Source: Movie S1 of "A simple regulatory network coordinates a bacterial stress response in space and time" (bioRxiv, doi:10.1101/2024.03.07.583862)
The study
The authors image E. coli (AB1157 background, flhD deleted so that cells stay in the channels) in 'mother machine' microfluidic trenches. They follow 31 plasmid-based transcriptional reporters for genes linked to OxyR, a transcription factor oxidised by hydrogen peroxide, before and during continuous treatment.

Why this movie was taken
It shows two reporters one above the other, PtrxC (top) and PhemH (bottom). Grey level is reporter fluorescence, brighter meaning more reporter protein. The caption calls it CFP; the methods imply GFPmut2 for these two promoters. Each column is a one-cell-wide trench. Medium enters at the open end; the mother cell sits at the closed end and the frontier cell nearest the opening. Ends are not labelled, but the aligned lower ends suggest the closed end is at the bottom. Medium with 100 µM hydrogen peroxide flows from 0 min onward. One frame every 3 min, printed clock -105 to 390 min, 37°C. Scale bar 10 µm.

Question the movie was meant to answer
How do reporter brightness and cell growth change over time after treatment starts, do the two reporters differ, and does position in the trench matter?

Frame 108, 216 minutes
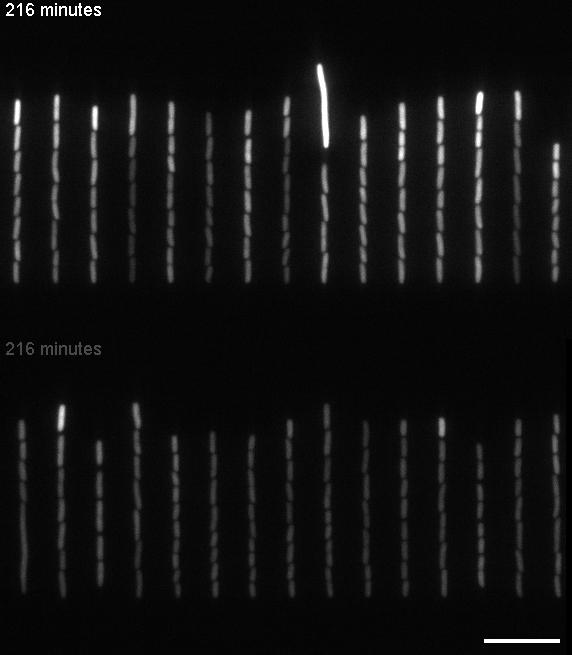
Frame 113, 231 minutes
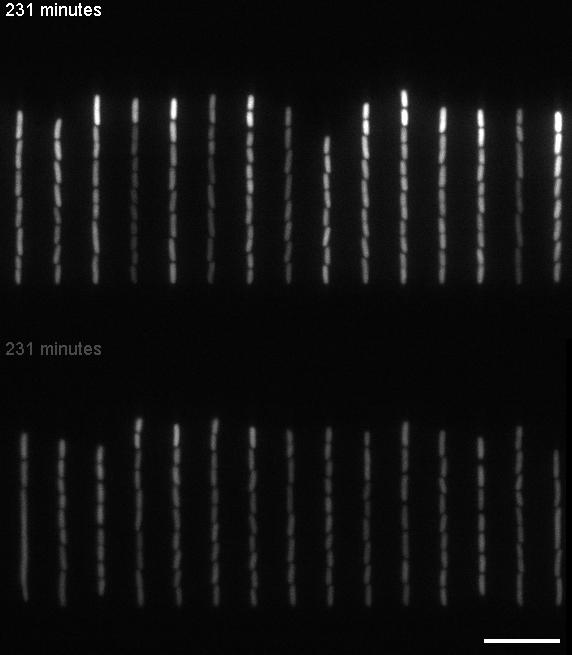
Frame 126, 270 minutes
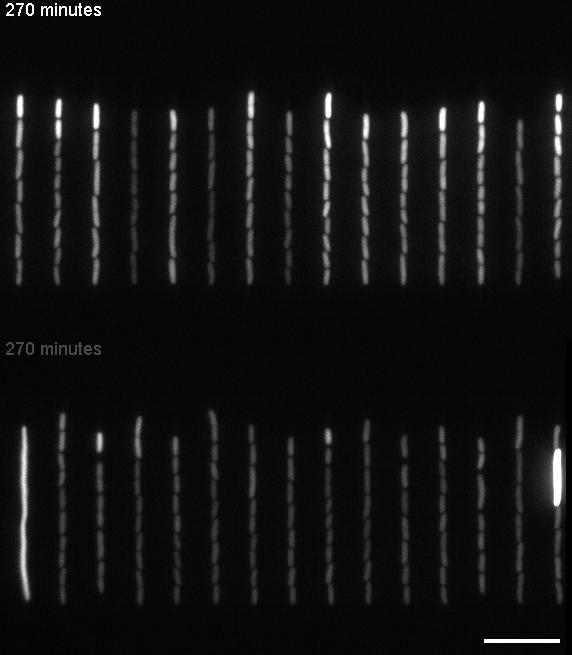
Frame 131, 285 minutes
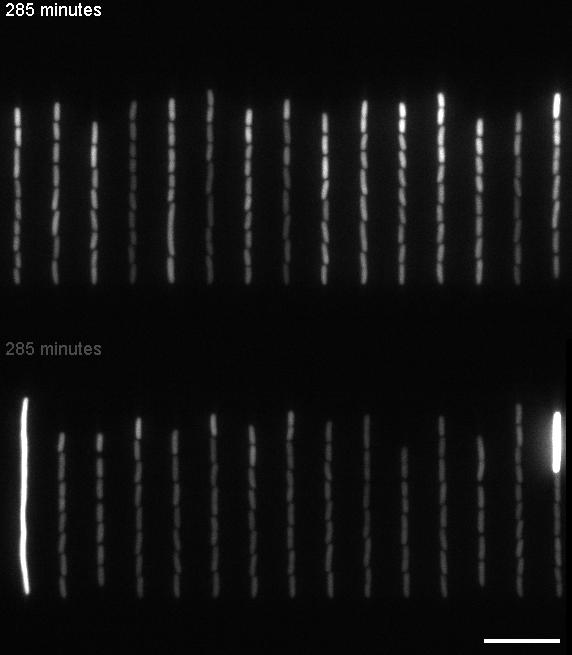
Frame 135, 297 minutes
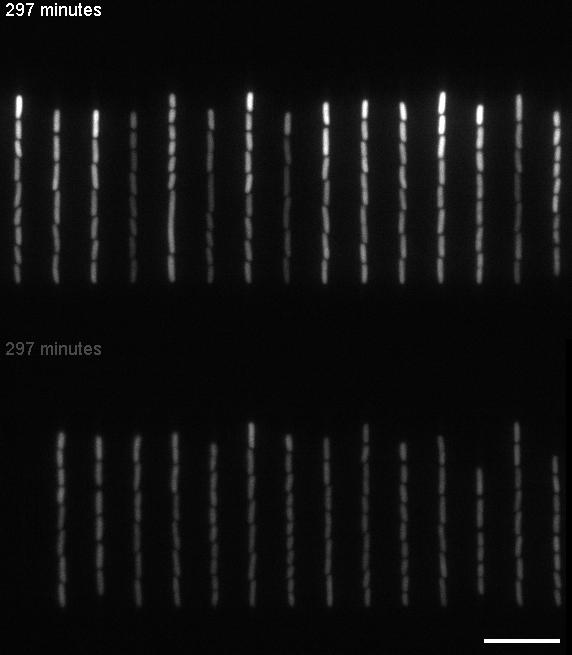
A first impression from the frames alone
A single shielded cell goes from dim to display saturation in about 12 min, hours after the population adapted. Seen: between 231 and 243 min one interior cell lights up far above every neighbour, with a dim cell ahead and dim cells behind. It stays saturated and elongates without visible division. It gained only about 8% length in 15 min, while the cells behind gained about 28%. Its relatives left in the trench stay dim. Inference: so fast a rise needs a large jump in synthesis, not retained reporter. Sudden loss of internal scavenging, iron or haem imbalance acting on hemH, or plasmid amplification could explain it. Its isolation argues against local peroxide.

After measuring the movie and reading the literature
One shielded cell switches on peroxide reporter alone
Nearly four hours into steady peroxide treatment, one bacterium deep in a row switched on a peroxide-response reporter to an estimated 27-40 times its previous level, while a constitutive marker in the same cell changed far less and its neighbours stayed dim; the cause is untested.

What could not be tested comes first: this cell has no chromosomal OxyR readout and no plasmid-borne constitutive colour, so cause is open. There is one event, so no frequency claim.

The observation is real. In 1 of 15 PhemH trenches, one cell with dim cells on both sides climbs from grey level 74 at 231 min to 228 at 243 min and then clips, while cells behind stay at 50-75. Glare beside it keeps growing until it leaves between 291 and 294 min, implying about 27-40 times its earlier level (estimate). It is the only interior cell to do so among 9,491 interior cell-frames after 105 min.

Movie S3, captioned as a separate Prna1 movie, is the same field as the PhemH panel: 11 of 11 frames correlate at 0.89-0.93 with a fixed offset, better than wrong times or PtrxC. It is probably the mKate2 segmentation channel (inference from Methods). In it the flare cell and the cells behind both gain about 1.3-fold by clipped row sum; by glare up to fivefold is possible. General protein build-up therefore cannot explain most of the flare. Plasmid dosage remains possible, because that marker is not on the reporter plasmid.

Lengths from S3 show the cell reached about 41 px by 228 min without dividing, long for this population but similar to the cell in front when it divided. Whether blocked division came first is therefore unclear, and my earlier claim is withdrawn. The cell then grew almost as fast as the column behind until about 264 min and lagged later. The reader's slower growth holds only late, and slow dilution is not the cause. The rise is no faster than frontier cells at peroxide onset; what is odd is that it is solitary, late and sustained.

Four other late brightenings occur in Movie S1: one PhemH and three PtrxC. Lengthening clearly precedes brightening in two of these, so hemH itself is not special. In S5, 15 of 25 interior PkatG highs have raised chromosomal PgrxA and 10 do not. No flare of this kind was found in S2, S4 or S5, and S6 could not be tested.

I put internal loss of peroxide or iron control acting through OxyR at 35%, a plasmid copy jump at 30%, both at 20%. The preprint plots single PhemH cells only before the event; several average figures were not opened. The closest paper, PMC10935545, ties fluctuations to neighbours; left as new is one isolated exception, unexplained.

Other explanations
1. Plasmid copy-number jump, about 30%. For: pSC101-type reporter plasmid; the paper invokes a rise in copy number when growth slows; PtrxC cells also brighten. Against: it needs about 27-40-fold alone and growth was near normal at onset. S3 does not test it, because mKate2 belongs to the host strain, not the reporter plasmid.
2. Both together (dosage or general expression times induction), about 20%. Prna1 glare allows up to about 5x general increase.
3. hemH-specific iron/haem signal not via OxyR, about 8%; kin PtrxC events argue weakly against.
4. Mutation of promoter, plasmid or regulator in this cell, about 5%; no test.
5. Slow-growth retention: rejected as main cause (3-4-fold in 12 min with near-normal growth).
6. Local peroxide leak: unlikely, adjacent cells stay dim.
7. Optical, debris or display artefact: rejected; the same cell outline is in both channels and moves with the column.

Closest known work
PMC10935545 (opened by keyword): same group, device and 100 uM peroxide, PgrxA-CFP. Same: single-cell OxyR reporter fluctuations in steady treatment. Different: those follow the number of barrier cells; here one interior cell rises without its neighbours. What is left as new: one isolated interior flare with a same-cell constitutive channel, cause unknown. I read passages only, so a similar event elsewhere in that paper is possible.
Search openings only, not opened: PMC9827559 (mutation burst at onset), PMC5785507 (pSC101 RepA mutants, about 5 to 31-113 copies), PMC7746676 (Salmonella virulence-plasmid heterogeneity, 1-8 foci).

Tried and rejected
My first draft said division failure clearly preceded the flare (35 px at 204 min). Re-reading checks shows that was the cell in front, which divided; the claim is withdrawn. I also withdraw that both PtrxC filaments lengthen before brightening: trench 5 does (62 px at 110 against 129 for its neighbours), trench 9 was already brighter when first long (174 against 129), and trench 14 is a short cell of about 30 px. Long-before-bright is clear in 2 of 5 late events (PhemH 1, PtrxC 5). S5 detector counts in a check are dominated by near-frontier cells and text or empty trenches, so not used. PhemH-channel lengths are inflated by blooming (64 against 60 px). Trench 2 long cells look like merges in clipped S3. Frequency with and without peroxide: not testable (1 event; 36 untreated frames). One long untreated PhemH cell (trench 6) reached 70-79, about twofold.

